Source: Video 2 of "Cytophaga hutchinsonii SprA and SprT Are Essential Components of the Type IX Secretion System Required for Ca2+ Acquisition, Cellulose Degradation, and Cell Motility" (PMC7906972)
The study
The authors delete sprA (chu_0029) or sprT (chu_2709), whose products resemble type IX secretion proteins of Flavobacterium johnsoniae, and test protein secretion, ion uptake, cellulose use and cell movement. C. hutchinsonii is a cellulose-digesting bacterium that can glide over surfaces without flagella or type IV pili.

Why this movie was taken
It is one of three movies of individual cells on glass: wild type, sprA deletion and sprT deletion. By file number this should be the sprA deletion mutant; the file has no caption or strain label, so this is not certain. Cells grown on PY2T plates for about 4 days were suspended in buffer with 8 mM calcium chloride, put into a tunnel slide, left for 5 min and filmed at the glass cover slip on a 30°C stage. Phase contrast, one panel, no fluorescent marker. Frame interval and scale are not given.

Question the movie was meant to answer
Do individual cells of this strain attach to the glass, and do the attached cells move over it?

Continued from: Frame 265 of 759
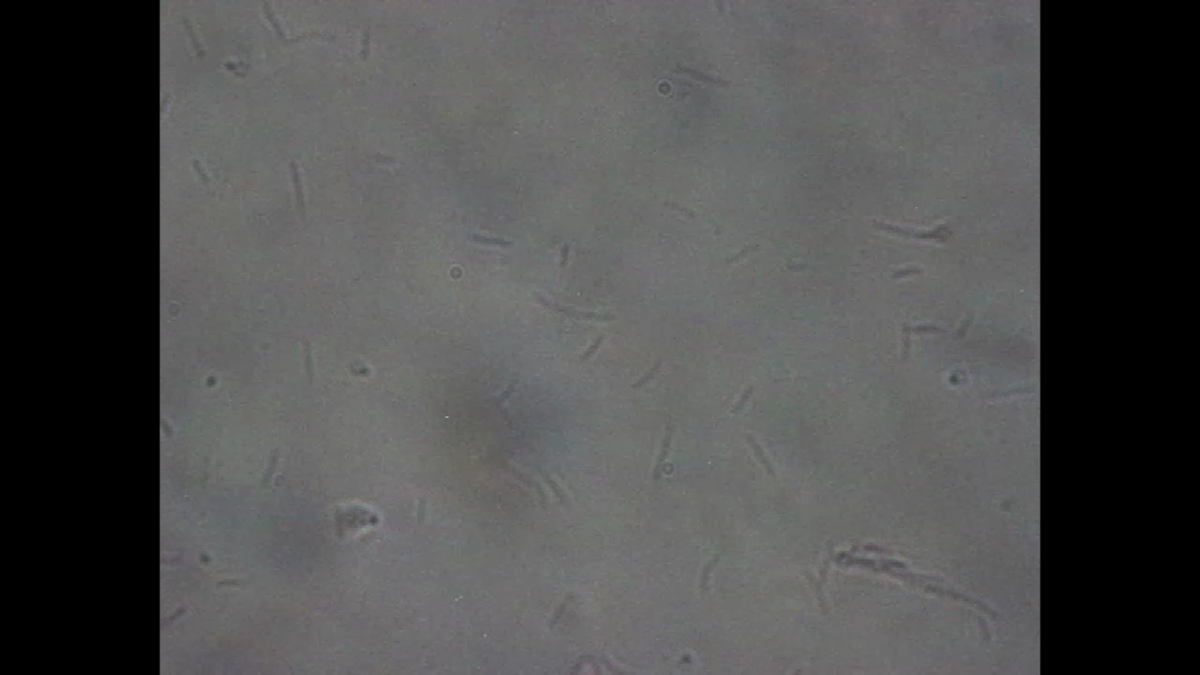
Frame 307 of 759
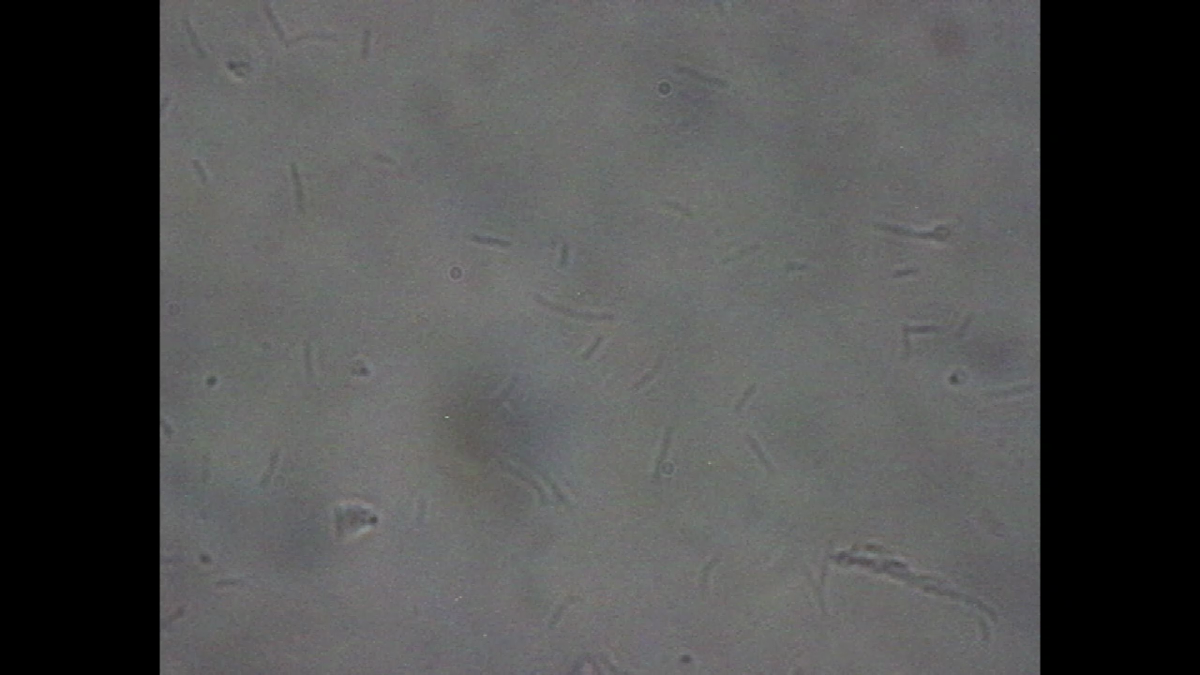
The cells keep their hold on the glass and none glides. The long curved cell, the straight rod with its short upright neighbour, the paired rods and the angled pairs all keep their positions and angles, so no cell has switched from rest to travel.

The loose body above the trailing end of the bundle behaves differently from both the attached rods and the drifting material. It changes between a compact spot and a short oblique smear, as a rod tumbling by Brownian motion would, yet it shifts by less than a cell length while other bodies drift farther. It is therefore probably a cell hovering close to the glass, where the flow is slow, or touching it loosely. This weakens the argument from drift alone, since near the wall even a free cell is hardly carried; the stronger sign of attachment is that the rods do not wobble as this one does.

The out-of-focus body beside the angled pair is carried toward it, and another enters near the field edge. The thin fork beside the bundle is unchanged. If this is the *sprA* mutant, passive adhesion without traction remains the likeliest reading, but stillness cannot separate missing adhesins from an inactive motor.

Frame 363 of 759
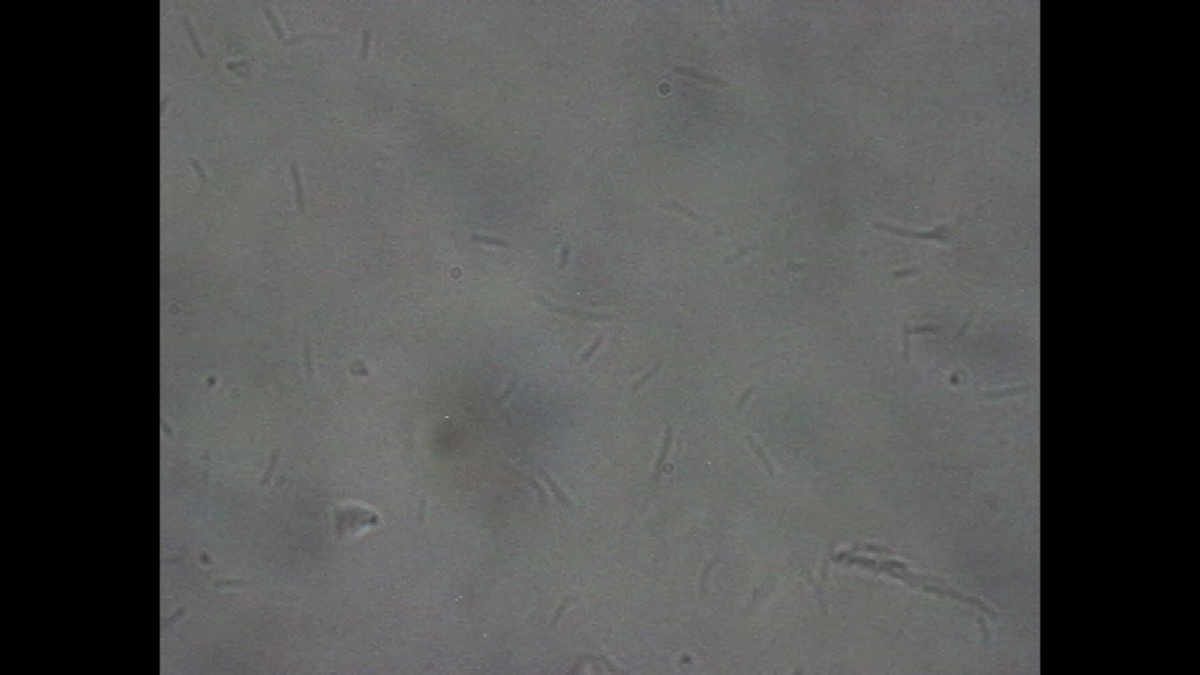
The cells keep their hold on the glass without gliding, while two loose rods tumble close to them. The body above the trailing end of the bundle is still there, now round, now oblique, and has not settled. A second one, a long blurred streak that turns as it moves, has approached the curved rod near the bundle; its changing outline fits a free cell rotating by Brownian motion slightly off the focal plane. The curved rod neither turns nor shifts.

Within the large fixed shadow, the body that earlier passed the paired rods becomes compact and distinct, slows, then moves on away from them and softens, so it is still in transit rather than landing. Another blurred body is carried across the angled pair near the field edge, shading its cells in turn without displacing them.

The paired rods, the straight rod and its short neighbour, the long curved cell and the bundle keep their positions and angles throughout, with steady contrast. If this is the *sprA* mutant, passive grip without traction still fits, with more duration but no new test of the mechanism.

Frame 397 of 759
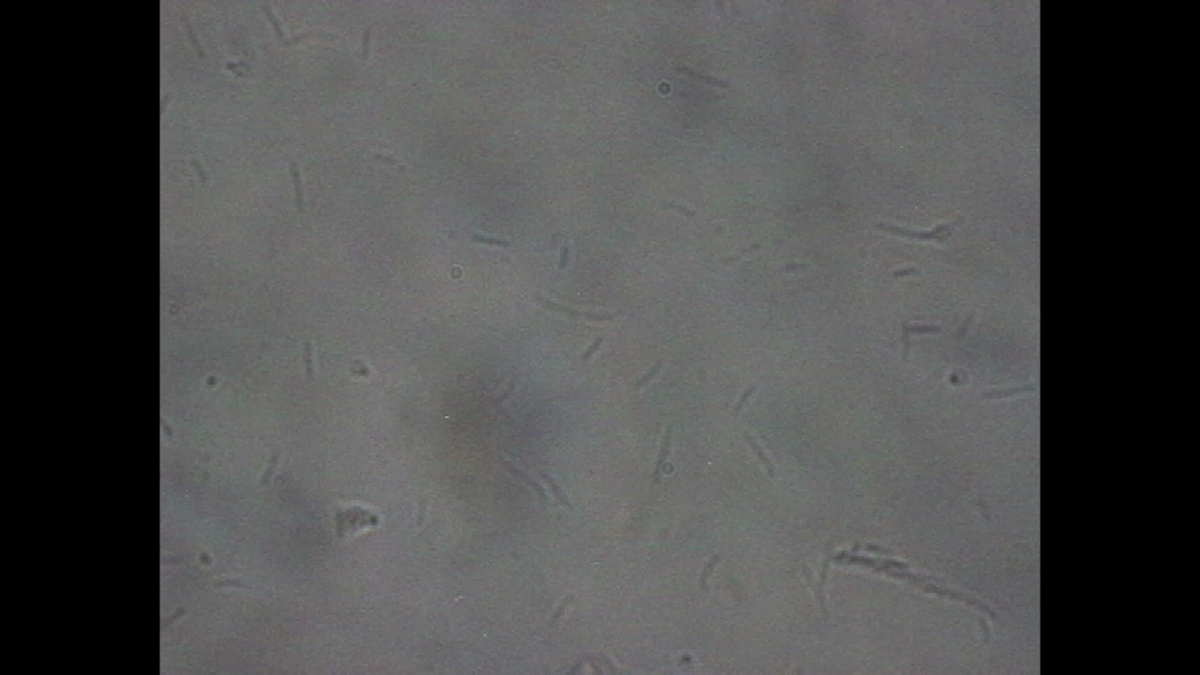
The cells already on the glass keep their hold without gliding, and two loose cells remain close to it without yet joining them. The one above the trailing end of the bundle goes on tumbling between a spot and a short oblique streak, within about a cell length of where it came in. The other, the blurred rotating body beside the curved rod, comes nearer to that rod, which stays where it is.

No new rod appears among the settled cells: the thin rod in the open area between the long upright rod and the straight rod with its short neighbour has lain in the same place, equally faint, since the start. Another short rod that looks dotted here is a matter of picture noise rather than fragmentation.

The compact body within the large fixed shadow has drifted out of it on the far side, so it was passing through the fluid rather than landing. The paired rods, the long curved cell and the bundle keep their places and angles. If this is the *sprA* mutant, passive grip without traction still fits.

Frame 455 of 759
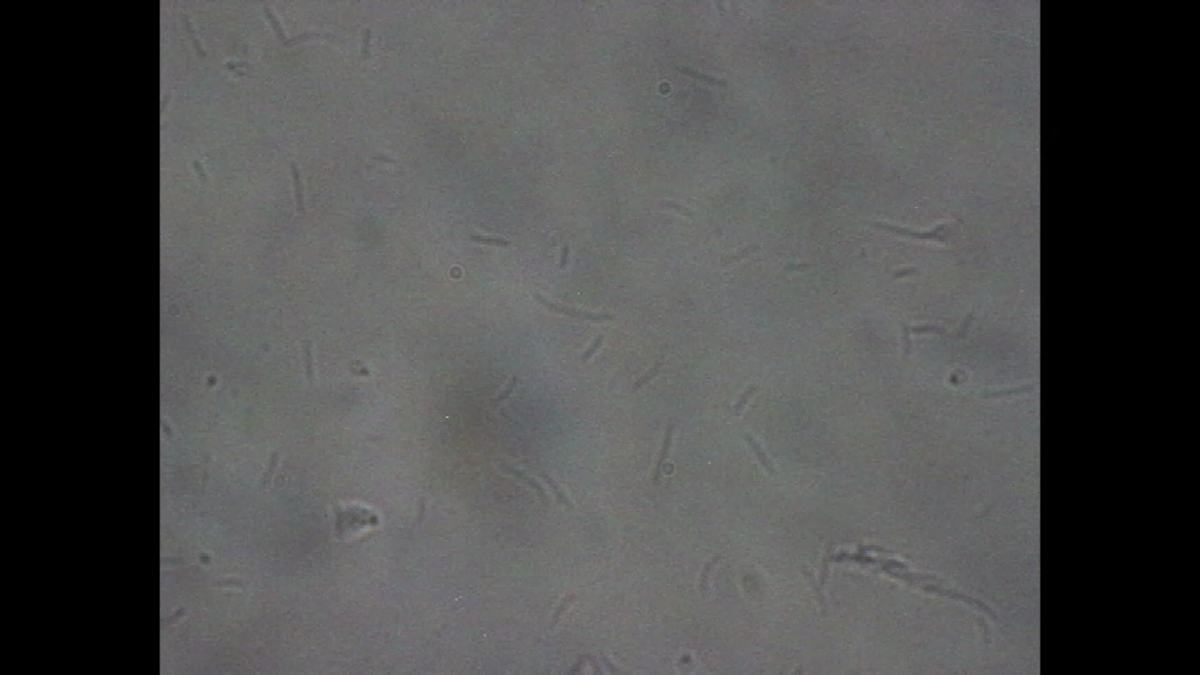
The single cells keep their hold on the glass without gliding, but the tangled bundle rearranges. Cells at its thick end slip by less than a cell length: a small loop at the outer tip flattens and a dark cell comes to lie farther in, while the trailing end and the thin fork beside it stay put. The change takes only a few successive pictures. It shows that cells in the clump can shift against each other, perhaps as a contact gives way; one slip that then stops is not gliding, though a brief push cannot be excluded.

The loose cell above the trailing end of the bundle, until now a tumbling spot or smear, shows the outline of a faint oblique rod for the first time. It may be lying down on the glass. The other loose cell becomes compact and dark beside the curved rod, still moving about, and the rod does not respond.

The body that left the large fixed shadow is carried on toward the upright rod beside a small particle, and that rod does not follow. If this is the *sprA* mutant, the single cells still show passive grip without traction; this interval does not test why traction is absent.

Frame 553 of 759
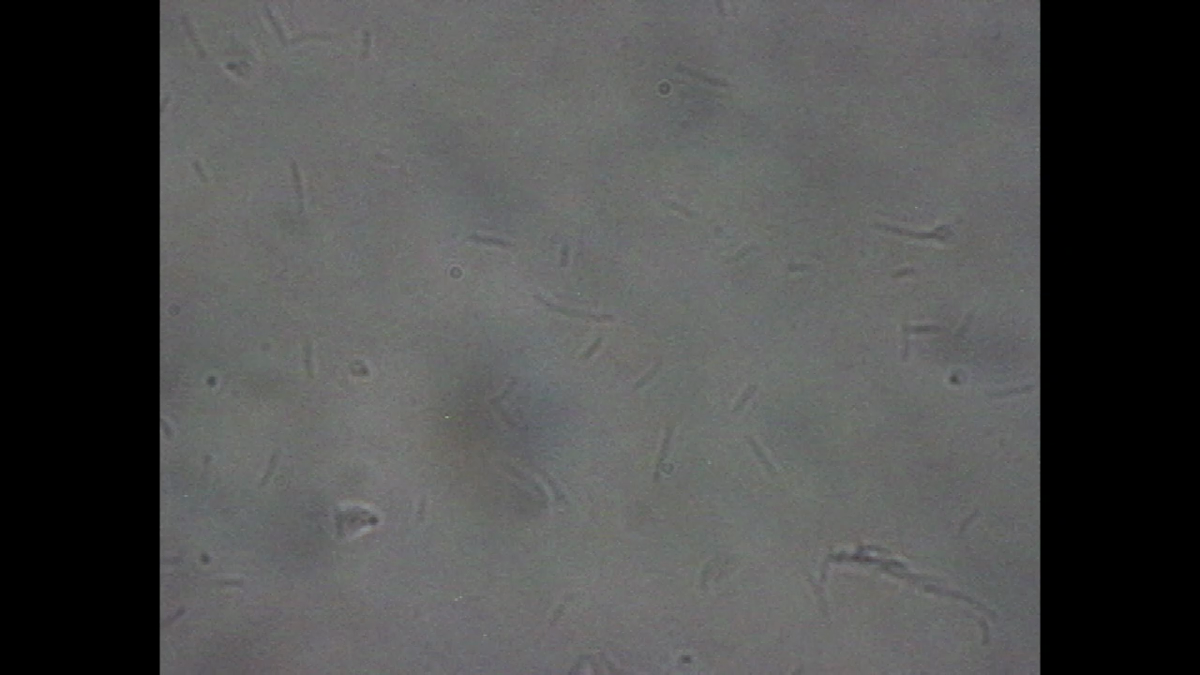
A loose cell lands on the glass and sticks. The tumbling body above the trailing end of the bundle sharpens into a short rod lying flat, shifts about half a cell length as it settles, and then stops: its wobble ends abruptly and it keeps its place and angle. It was followed in from the field edge, and its neighbours do not sharpen with it, so this is an attachment rather than a cell revealed by focus. Once down it does not travel.

The other loose cell stays beside the curved rod, turning from a dark round spot to an elongated smear, and ends blurred against the rod without moving it. The thick end of the bundle keeps the arrangement it took up in the previous interval.

The blurred body in the fluid passes the upright rod beside the small particle and continues downstream, and that rod is not displaced. The long curved cell and the angled pairs also hold. If this is the *sprA* mutant, its cells can still attach passively during filming, and the newcomer shows no traction either.

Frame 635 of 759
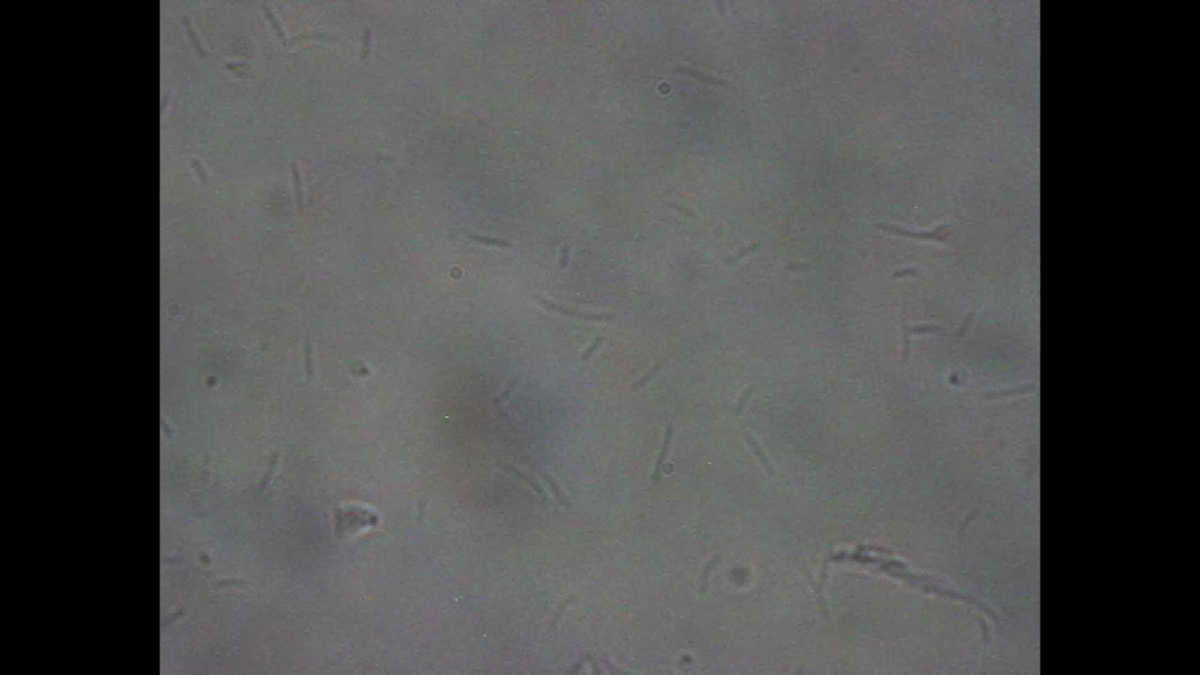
The cells keep their hold on the glass without gliding, while loose material moves beside them in more than one direction. The loose cell beside the curved rod, blurred against it at first, sharpens into a round dark body, as a rod seen end-on would, and moves away from the rod toward the bundle. The other blurred body slips the opposite way with the general drift, past a small dark particle that stays put. The current therefore does not explain all the motion: the loose cell wanders within about a cell length or two of the curved rod, as expected of Brownian motion close to the wall where flow is slow, or of a loose tether. The curved rod is not carried along.

The cell that landed above the trailing end of the bundle remains exactly where it settled, at the same angle and contrast. Its stillness, after so much tumbling, shows what attachment to this glass does to a free cell. If this is the *sprA* mutant, neither it nor the older holders yet shows traction.

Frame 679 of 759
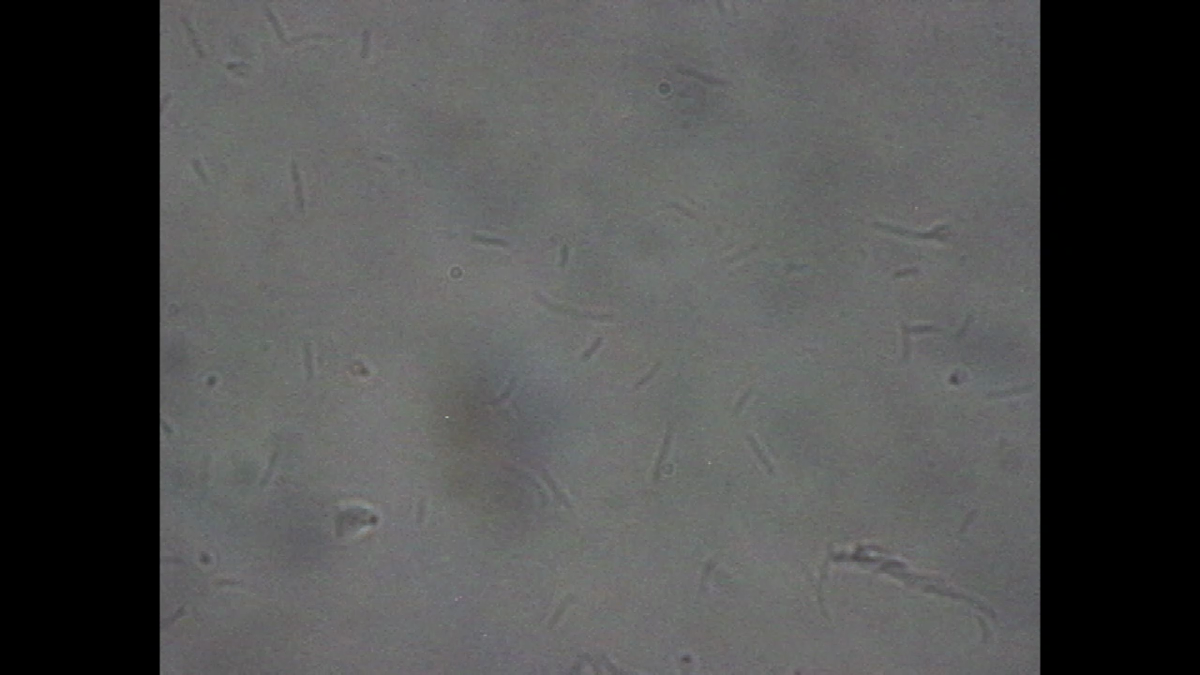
The cells on the glass still hold without gliding, while the loose body beside the curved rod near the bundle behaves as an unattached cell would. Instead of continuing toward the bundle, the round body edges back toward the rod, turns into a broader, elongated block, and then blurs until it is hard to see. A free rod first seen nearly end-on and then tipping over as it leaves focus would look like this, though a tumbling clump would too. Its reversal favours Brownian wandering over steady flow. The curved rod neither turns nor follows, the kind of contrast expected between attached and free cells.

The cell that landed above the bundle's trailing end has not shifted, turned or loosened, and the bundle is also unchanged. If this is the *sprA* mutant, passive grip without traction still fits, but the cause of the missing traction is untested.

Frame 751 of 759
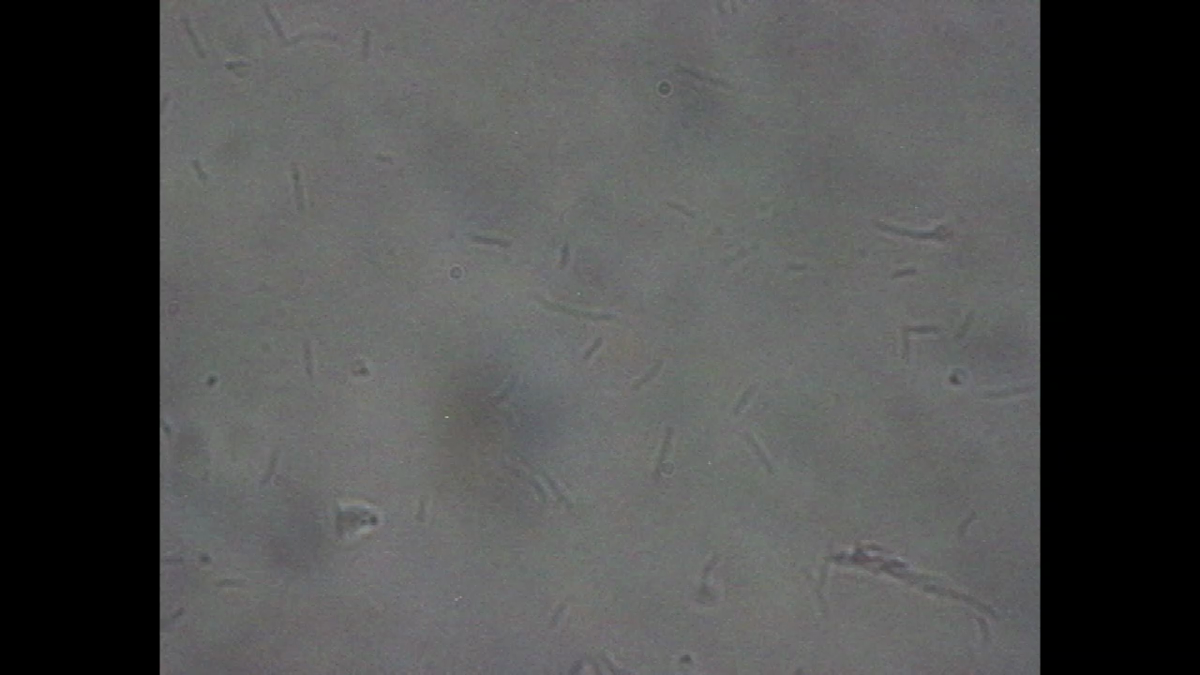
The single cells end this stretch as they began, holding the glass without gliding. The long curved cell, the straight rod with its short neighbour and the angled pairs keep their positions and angles, and the bundle keeps the arrangement it took up partway through. Meanwhile a blurred body, probably a loose cell or clump, drifts steadily away from a slanting rod toward the field edge, and the rod does not follow.

The loose cell that blurred out beside the curved rod slides past it, shows as a smear across one end, and there darkens into a compact body. It has stayed at that end for several successive pictures, so it may be catching on the rod's pole or on the glass beside it, but whether it sticks cannot be told. The rod itself does not travel.

The landed cell above the bundle's trailing end has not moved. No cell at the glass has glided, so if this is the *sprA* mutant, passive adhesion without effective traction fits best. Missing exported adhesins could explain lost traction, but adhesion has survived, so they cannot be the only means of holding glass; showing what is missing needs protein evidence.

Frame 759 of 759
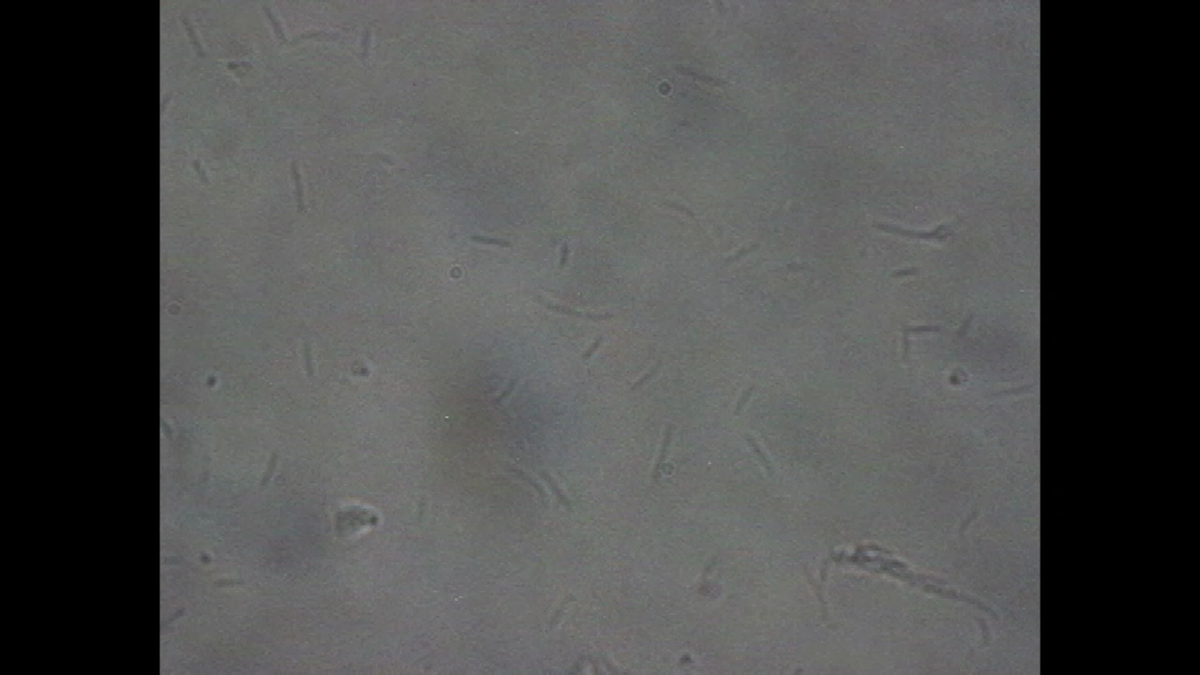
The cells stay put through the last step: none glides, detaches or lands. These few frames hold only one new picture, so small differences in how crisp the paired rods, the thin fork or other rods look are within the picture-to-picture noise and say nothing about the cells. Blurred bodies in the fluid likewise hardly change.

The compact body is still at the end of the curved rod, with a slightly different outline, so it is not yet clear whether it has stuck. The cell that landed above the bundle's trailing end also remains in place.

If this is the *sprA* mutant, passive hold without effective traction is still the best reading; the frames cannot say whether adhesins, their export or the motor is at fault.

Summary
In gliding relatives such as *Flavobacterium johnsoniae*, the type IX system exports adhesins, and a proton-driven motor carries them along the cell, so gripping and pushing depend on the same surface proteins (PMC8986121). Here, *Cytophaga hutchinsonii* rods held the glass without travelling: none of 37 clearly outlined single rods left its place between frames 1 and 759 (elapsed time unknown). Loose bodies meanwhile moved, most drifting one way with a slow current; one crossed some 14 cell lengths, from the slanting rod past the paired rods to the field edge (frames 1–669). A tumbling cell came in from the field edge (about frame 233), hovered near the glass, then lay flat above the bundle's trailing end and stuck (frames 437–495). Another wandered beside the curved rod from about frame 315. Cells at the thick end of the bundle slipped once (frames 405–429). Focus was steady throughout. The largest shadow is fixed and absent from the companion movies, so it belongs to this preparation, while other fixed shadows recur in all three and are in the optics. If this is the *sprA* mutant, passive adhesion without traction fits best.

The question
The movie answers the question largely: cells attach, and attached cells do not glide. In the companion movie presumed to be wild type, recorded at similar length, about 42% of the single rods had left their starting places by the end and many new places were filled; here none left, and the one new place was the landing. The third movie, presumed to be *sprT*, also shows almost no departures. Attachment is supported because free cells near the glass tumble visibly while the rods do not, and because one cell's wobble stopped when it landed. The movie does not test how firmly cells hold, or whether fewer attach than in the wild type. Strain labels rest on file numbers, and the file repeats each picture for about eight frames, so brief movements could be missed.

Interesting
1. One cell landed and stuck without moving afterwards (hovering from about frame 241, flat and fixed from about 495 to 759). Attachment therefore continues in this strain and does not require gliding. Confidence is high that it landed, since it was followed in and no neighbour changed focus with it, but it is a single event. Counting landings and releases in wild type and mutant, with and without calcium, would show whether sticking is weakened.

2. Adhesion survives although traction is absent. In *F. johnsoniae*, deleting the motor genes *gldL* or *gldM*, or a motor mutation that blocks adhesin export, leaves cells unable to stick to glass, whereas a motor mutant that still exports its adhesin sticks but does not glide (PMC8986121). If this is the *sprA* mutant, *C. hutchinsonii* probably has another way of holding glass, or still exports some adhesin. Confidence is moderate. Surface labelling of exported proteins, and stepped flow to measure hold, would separate these.

3. A loose cell stayed within about two cell lengths of the curved rod from about frame 397 and sat at its end from about 711 to 759, and a blurred body swung beside a two-lobed clump throughout. Both may be cells loosely tethered to other cells, but slow flow near the wall could also keep them there. Confidence is low. Faster filming under gentle flow would show whether they are tethered.

